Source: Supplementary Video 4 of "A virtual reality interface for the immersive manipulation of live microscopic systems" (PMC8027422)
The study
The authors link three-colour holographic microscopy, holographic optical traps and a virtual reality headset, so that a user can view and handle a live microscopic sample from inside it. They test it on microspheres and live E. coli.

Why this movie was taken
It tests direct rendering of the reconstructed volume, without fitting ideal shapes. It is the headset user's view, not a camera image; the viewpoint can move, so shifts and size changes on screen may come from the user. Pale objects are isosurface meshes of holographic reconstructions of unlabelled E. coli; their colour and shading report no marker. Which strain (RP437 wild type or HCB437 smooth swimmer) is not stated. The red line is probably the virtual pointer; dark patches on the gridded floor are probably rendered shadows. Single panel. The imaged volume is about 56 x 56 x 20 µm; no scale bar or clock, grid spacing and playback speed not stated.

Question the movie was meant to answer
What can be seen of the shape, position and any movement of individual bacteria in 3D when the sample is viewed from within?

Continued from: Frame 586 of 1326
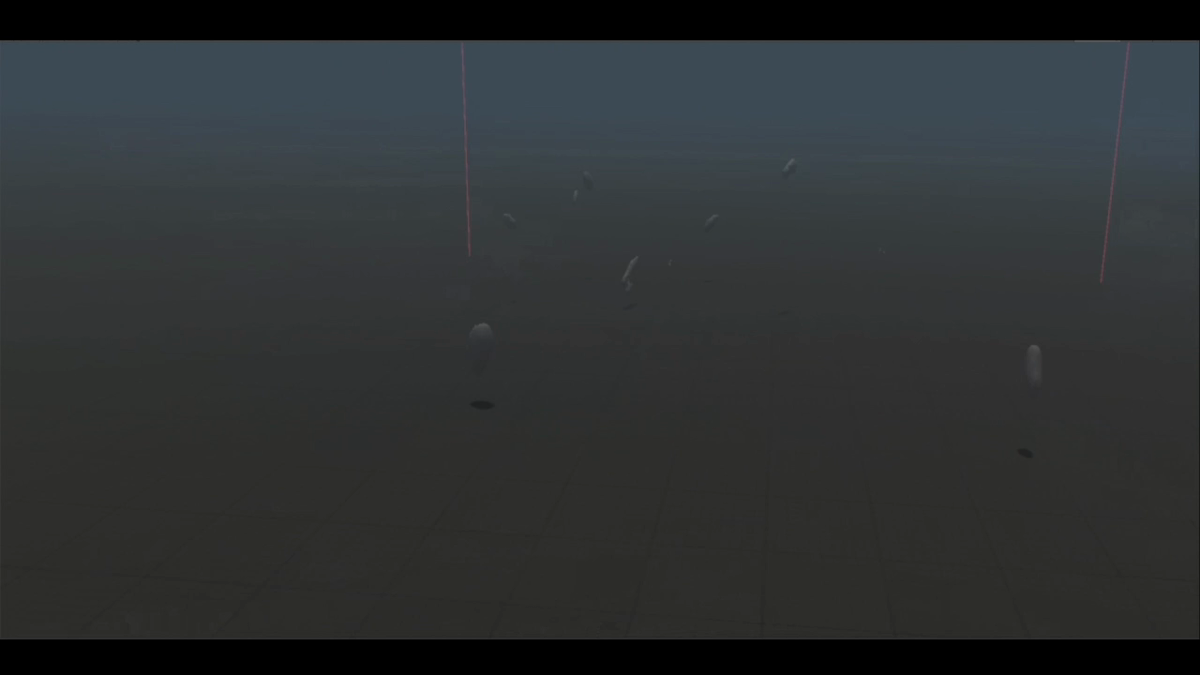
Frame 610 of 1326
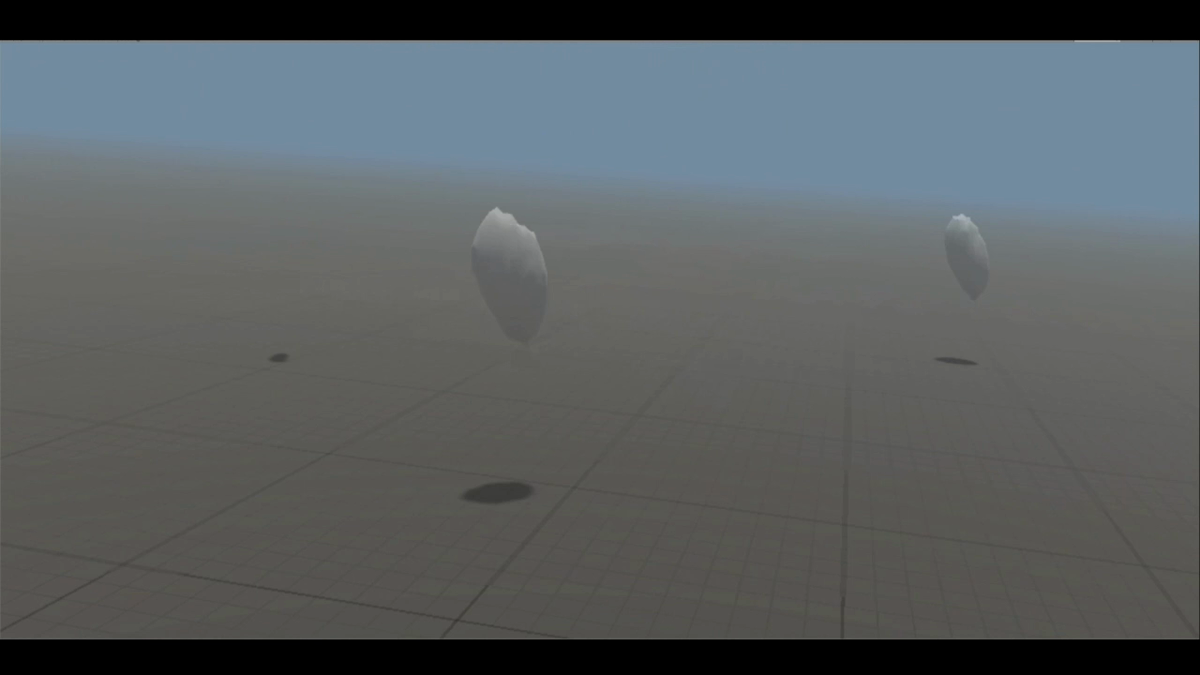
The view fades out and reopens much closer to a few E. coli, so earlier cell identities cannot be carried across this cut. In the short stretch that follows, one cell probably travels while another reorients in place. The nearest large cell and its shadow shift together relative to the floor grid, as a swimmer pushed by flagella would. The farther cell's shadow moves only as much as the grid, yet its body swings from leaning one way to the other.

At normal video speed, that swing is large for Brownian rotation alone over four frames. In other work, E. coli bodies counter-rotate against the flagellar bundle and often wobble, so a wobbling body or an active turn could contribute. However, the nearest cell also changes from squat to tall, and both bodies have jagged tops. Unstable reconstruction along the optical axis could therefore explain much of both changes, and neither shows a tumble. A small, distant body vanishes while a shadow remains, more consistent with incomplete rendering than swimming out.

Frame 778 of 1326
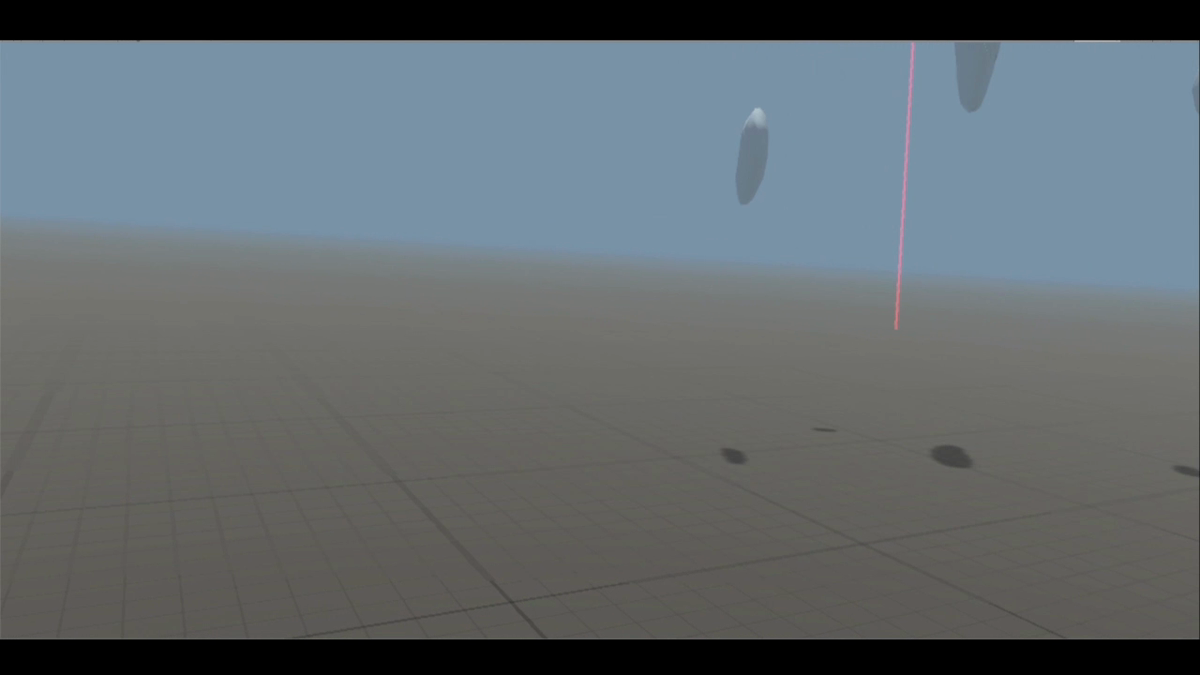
Three E. coli probably lack net propulsion, while others swim past them. Two steep cells and a larger leaning one between them keep their order beside the vertical frame edge from about frame 664 onward. If the middle body in the current view is the same cell, it reorients without travelling far: its profile goes from tilted to steep, and its shadow from long to compact. Brownian rotation, weak flagellar turning or a loose trap could explain this. The shadow confirms that the rendered body changed, but not that the cell did.

The nearest cell at frame 610 keeps moving the same way with its shadow and leaves view by about frame 619, as a continued run would. From about frame 646 to 700 a low cell recedes along the floor, steadily passing from one side of the edge to far beyond it. A second enters close to the viewpoint near frame 727 and recedes along a gently curved path, its shadow moving with it, until about frame 757. The three cells beside the same edge shift little, so these are probably flagella-driven runs rather than parallax.

The second runner ends as a rounded body with a smaller piece beneath it. No constriction develops, so poor reconstruction is likelier than division.

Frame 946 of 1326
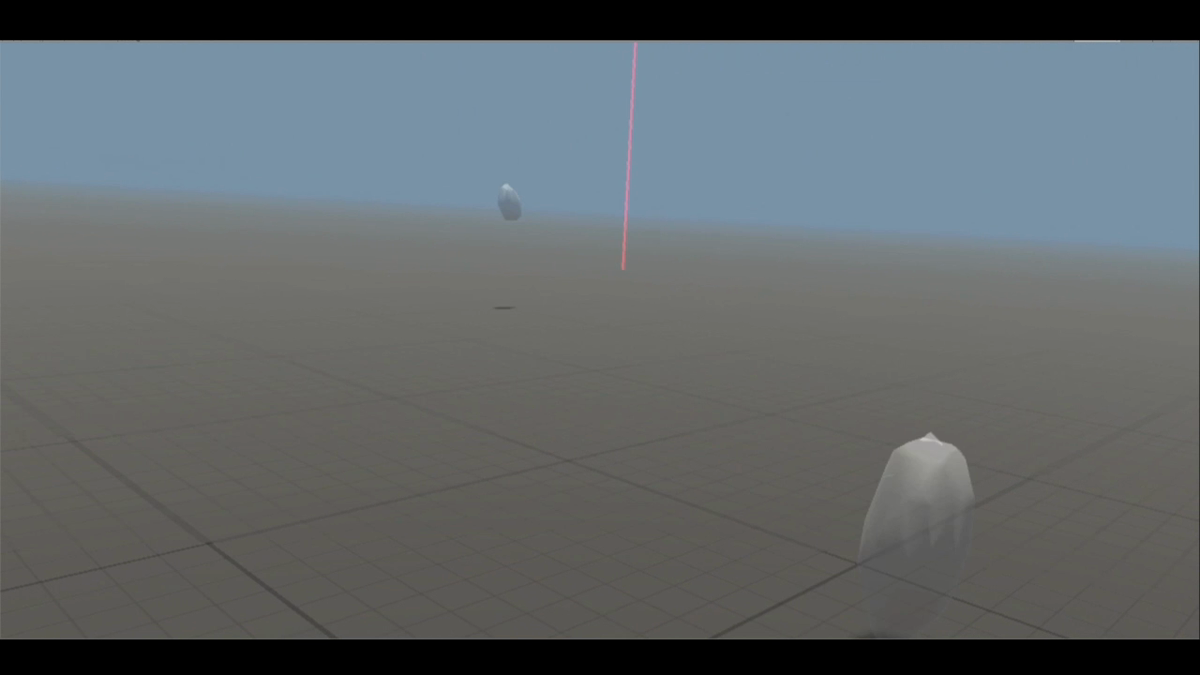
Several E. coli swim through this stretch one after another. Around frames 787–799 a low, rounded cell moves along the floor about three times as far as the pan carries a steep stationary cell. Around frames 838–847 a large, near cell moves past the frame edge in even steps. From about frame 892 to 922 a cell above its shadow recedes from the viewpoint, body and shadow shrinking together. Flagella-driven runs fit these paths; none shows a clear tumble. Between them most views contain few or no cells, as expected when looking out of a dilute suspension from within.

The viewpoint turns steadily one way, so the vertical edge that returns midway is probably a different corner. The steep cells of frame 778 have been panned out of view rather than shown to swim off.

Beside a further corner, two small lobes in line hold their place from about frame 925, sometimes joined and sometimes apart; only one shows now. They could be a dividing cell, two linked cells or a long cell with a poorly reconstructed middle.

One low body has a scalloped top and a straight-cut base, which a rod-shaped cell would not have; its mesh is probably truncated at the volume's limit. The nearest cell looks large mainly because it is close.

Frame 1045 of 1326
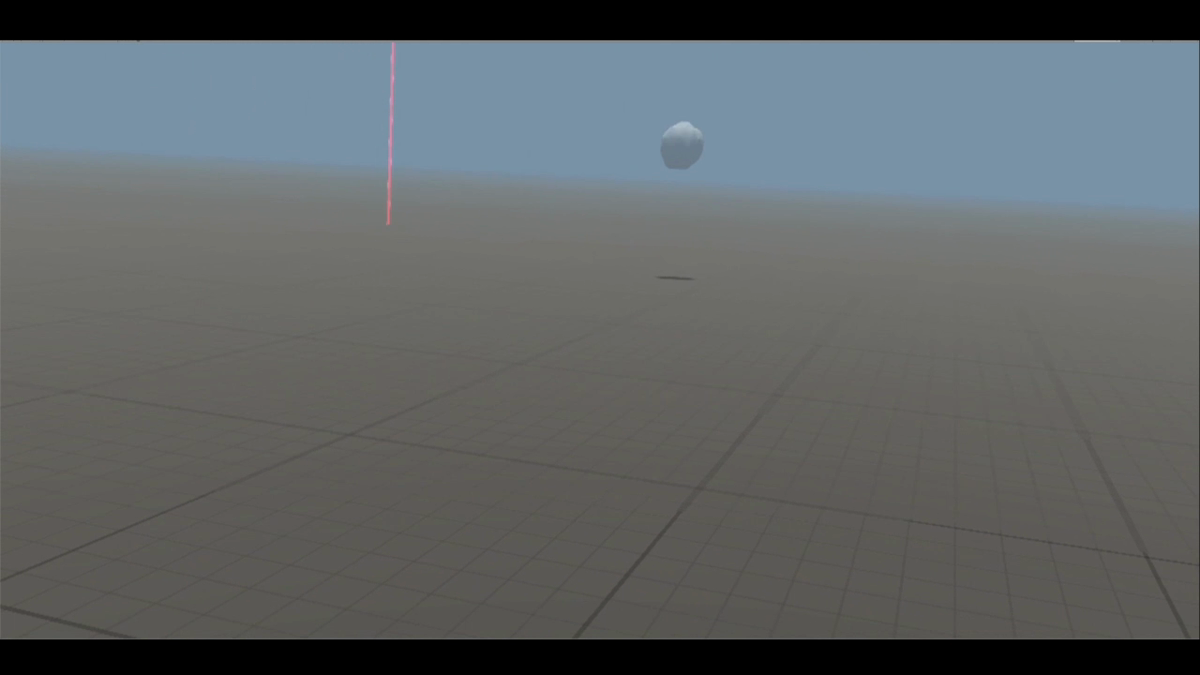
E. coli that hold their places are passed by two that swim. The large cell nearest the viewpoint at frame 946 recedes until about frame 964, its shadow moving away with it. A lobed, level body then enters close by at about frame 967 and recedes for nearly 40 frames, crossing from one side of the vertical frame edge to the other and shrinking with its shadow. It moves roughly along its long axis at first, as expected of a run pushed by a flagellar bundle; its changing lobes are probably mesh errors.

The high rod beside that edge keeps the same side and the same lean while the viewpoint swings. Its distance from the edge grows slowly, which could be drift or parallax. It shows as two aligned pieces, then as one rod, and finally as two lobes joined by a narrow waist. Because the pieces keep one axis and rejoin, they probably belong to one long body whose middle often drops out. A dividing cell or two linked cells would look like this, but no progression is visible.

The view then turns to another edge, where a rounded, high cell moves across the view almost in step with that edge. It may be a rod seen end-on, or a coarse mesh.

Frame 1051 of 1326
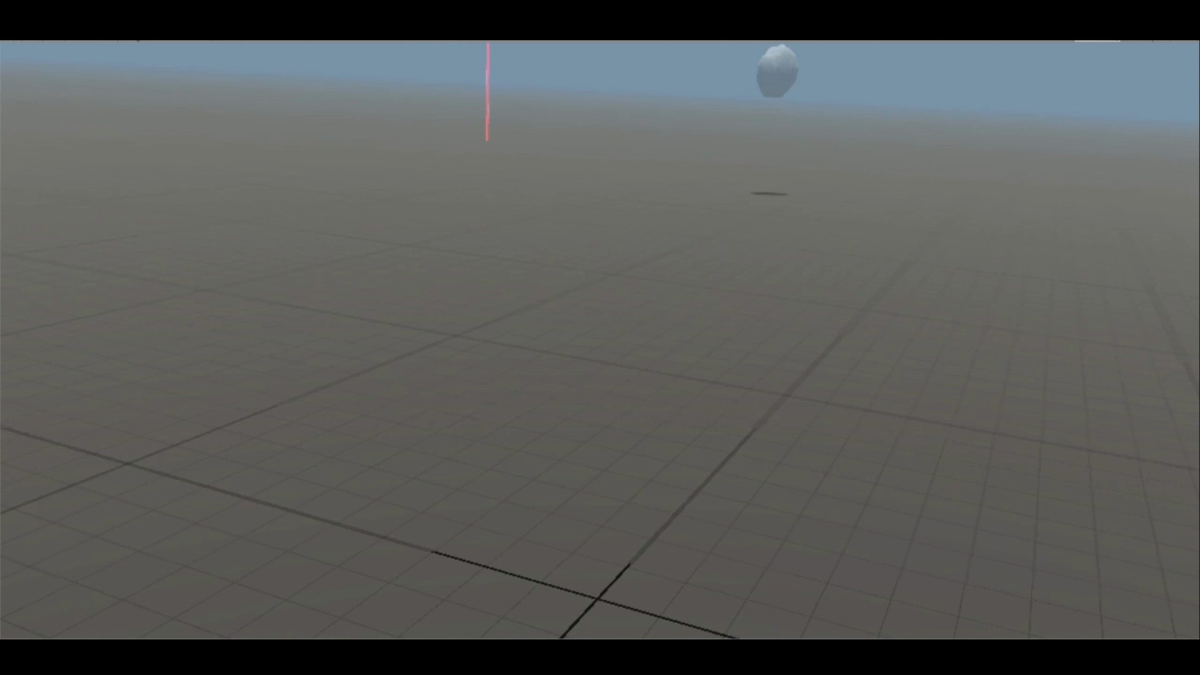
The one E. coli in view still shows no net propulsion, which extends the hold reported at frame 1045. As the viewpoint tips down and turns, this cell and its shadow cross the view almost in step with the vertical frame edge, and their distances from it barely change. If playback is near real time, a cell running at the 20–30 µm/s typical in other work would cover several micrometres over these six frames. Such a run should show unless it pointed mostly along the line of sight, and the nearly constant apparent width gives no sign of that. Brownian motion would be only a fraction of a micrometre, so a non-motile or trapped cell fits, as does a brief pause.

The gap between cell and shadow narrows slightly, but the floor grid shrinks too, so perspective explains this better than sinking. The body goes from rounded to slightly taller with an uneven top, a change small enough to be mesh variation rather than a turn or growth.

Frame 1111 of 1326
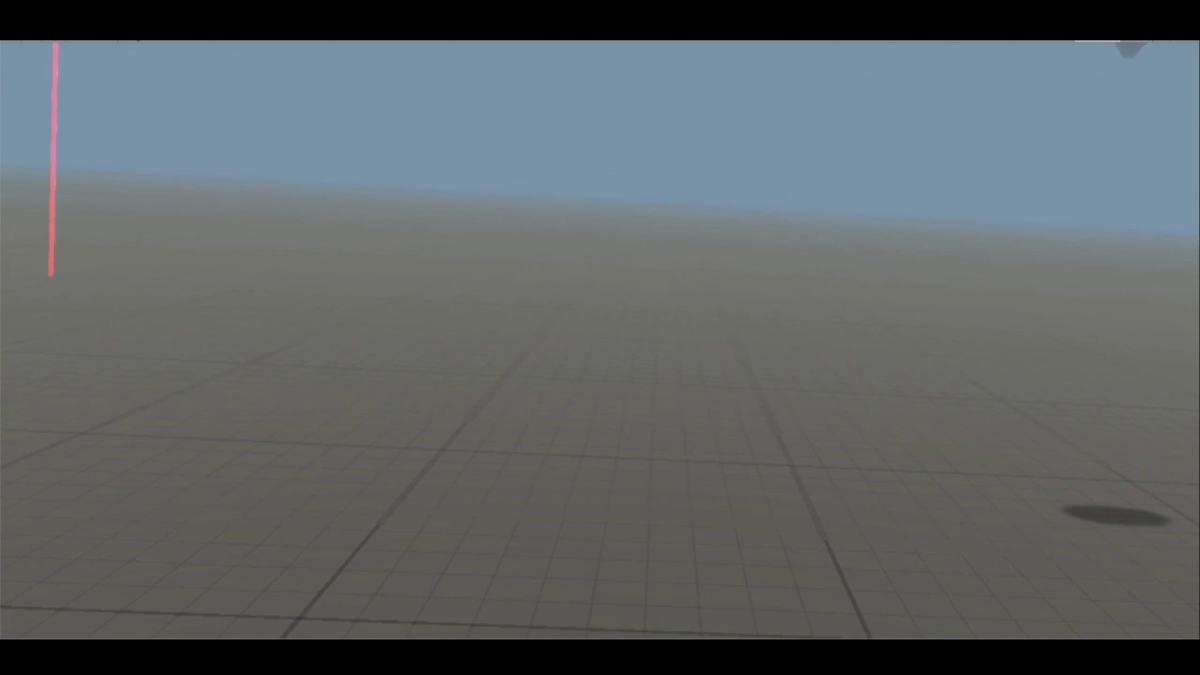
The high E. coli cell keeps its place without net propulsion for about 20 more frames. While the viewpoint pans, the cell and its shadow stay almost the same distance from the vertical frame edge until they leave view, which favours a non-motile or trapped cell over a brief pause.

Four shadows without bodies then show that other cells hang above the view, so frame 946's near-empty views may partly reflect a low line of sight. The largest shadow stays near one floor-grid crossing while its long axis swings steadily round, so its cell probably turns with little travel, by Brownian rotation or weak flagellar turning. A smaller shadow starts beside the same grid line and, from about frame 1087 to 1099, travels along it toward the viewpoint in growing steps. A swimmer approaching overhead would cast such a shadow.

A huge furrowed body then appears, very close to the viewpoint rather than grown, and is gone within about ten frames; it may be that approaching swimmer, though the link is not seen. The remaining shadows vanish as the view tips and pans, so their loss says nothing about motility.

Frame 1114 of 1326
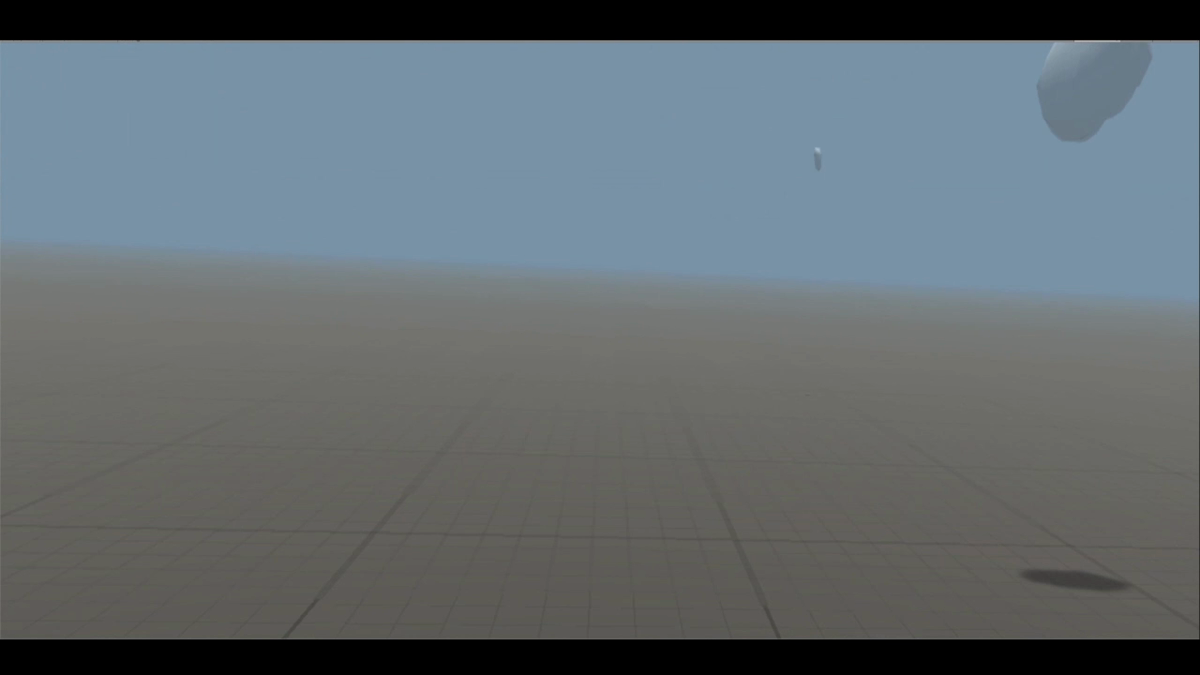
One E. coli hangs well above the floor with no sign of a run. As the viewpoint tips up, a large body comes into view almost directly above a shadow, which supports the frame 1111 inference that bodiless shadows mark cells above the view. This shadow moves almost in step with the floor grid, slipping by perhaps a fifth of its length. If playback is near real time, Brownian motion over three frames could explain so small a shift, whereas a run at typical speed should carry a cell about a body length or more unless it pointed mostly vertically.

The lower end changes from a narrow point to a broad, rounded lobe and descends somewhat more than the background. A changing mesh explains this better than growth or sinking.

A small, upright rod appears farther off within two frames and then keeps its shape. Its abrupt arrival suggests reconstruction filling in more than swimming into view, so its motility is undetermined.

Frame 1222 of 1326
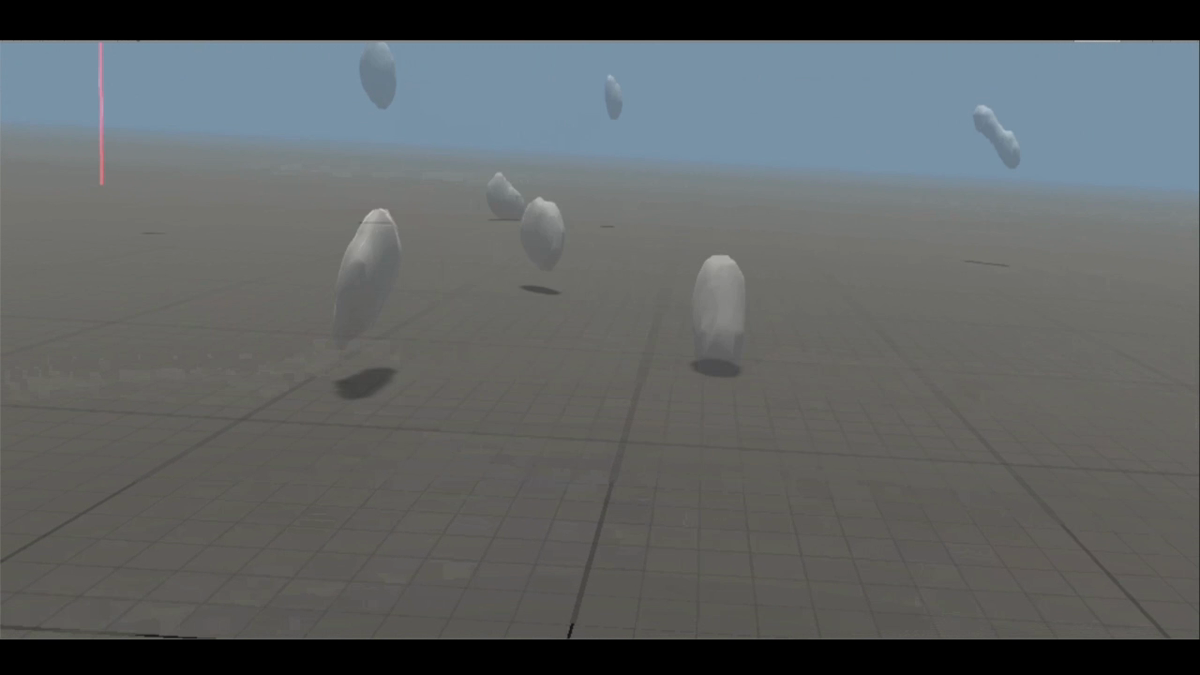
Three distant E. coli hold their arrangement over the last 36 frames, while nearer cells swim through the space below them. A steep cell, a thinner rod and a waisted body keep the same order, lean and roughly the same spacing while the viewpoint swings; non-motile or trapped cells would do this. Between about frames 1201 and 1222 a low cell moves steadily across the floor, and a very close one passes in the same sense for about 10 frames. A third comes down from high: the gap to its shadow shrinks by more than two-thirds, too fast for sinking, so a downward run is likely.

The waisted body is the best candidate for a dividing cell. Its two lobes and narrow middle recur in most views from about frame 1189, above a long, thin shadow, and it probably is the two-lobed body seen beside the same corner around frames 925–1021. In other work, an FtsZ-guided septum takes many minutes to close, so my frame 313 expectation that a true constriction would visibly deepen was too strict if playback is near real time. Only specks show at first, so dropout affects it, and two cells end to end remain possible.

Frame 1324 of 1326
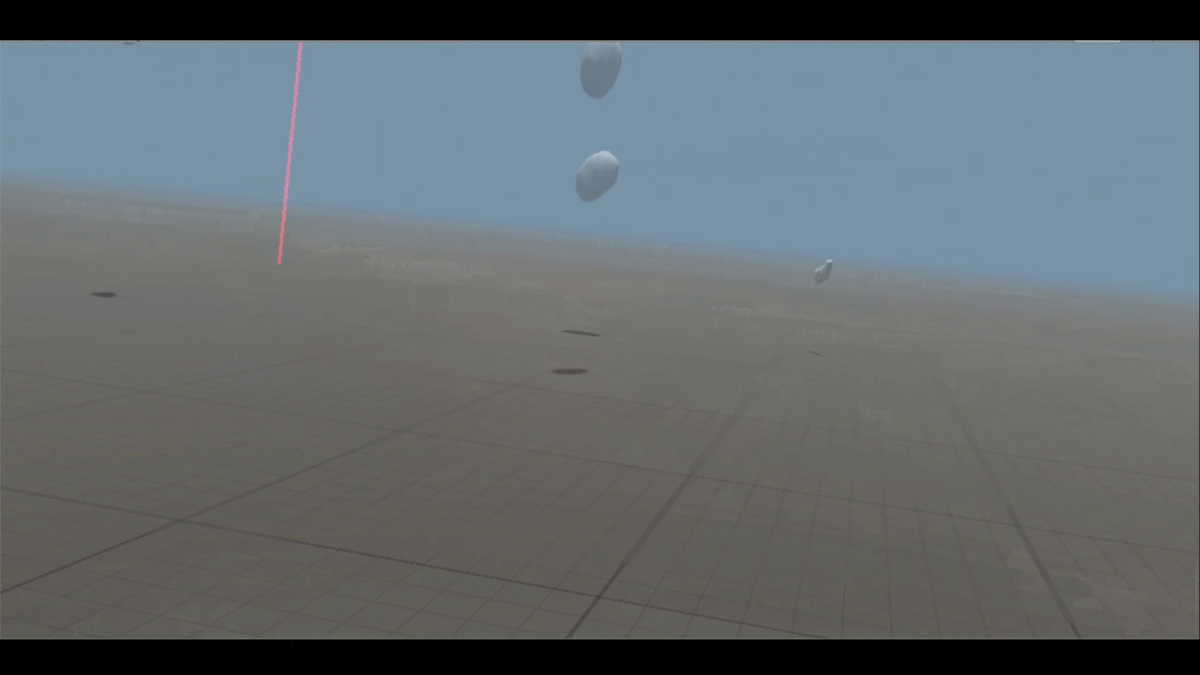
At least two E. coli are probably swimming while distant cells stay put. Early on, a near cell and its shadow rise and move toward the viewpoint for about 15 frames, crossing floor-grid lines against the slight pan. In the last ten frames another, high cell passes the frame edge and recedes in even steps, its shadow receding with it. The distant cells do not share these motions, so flagella-driven runs fit better than parallax.

The steep distant cell persists throughout. Its profile becomes rounder and more tilted, as expected of Brownian rotation or weak flagellar turning; its growing distance from the edge could be slow drift or parallax. The thin rod is out of view or unrendered for a time, then returns at its old place beside the steep cell, so its absence was not swimming.

The waisted body splits into two unequal pieces at times between about frames 1231 and 1240, then rejoins with the same lean and narrow middle before the view turns away near frame 1252. The splitting is therefore reconstruction dropout, not separation of daughters. A dividing cell or two cells end to end remain possible, because the waist itself keeps coming back.

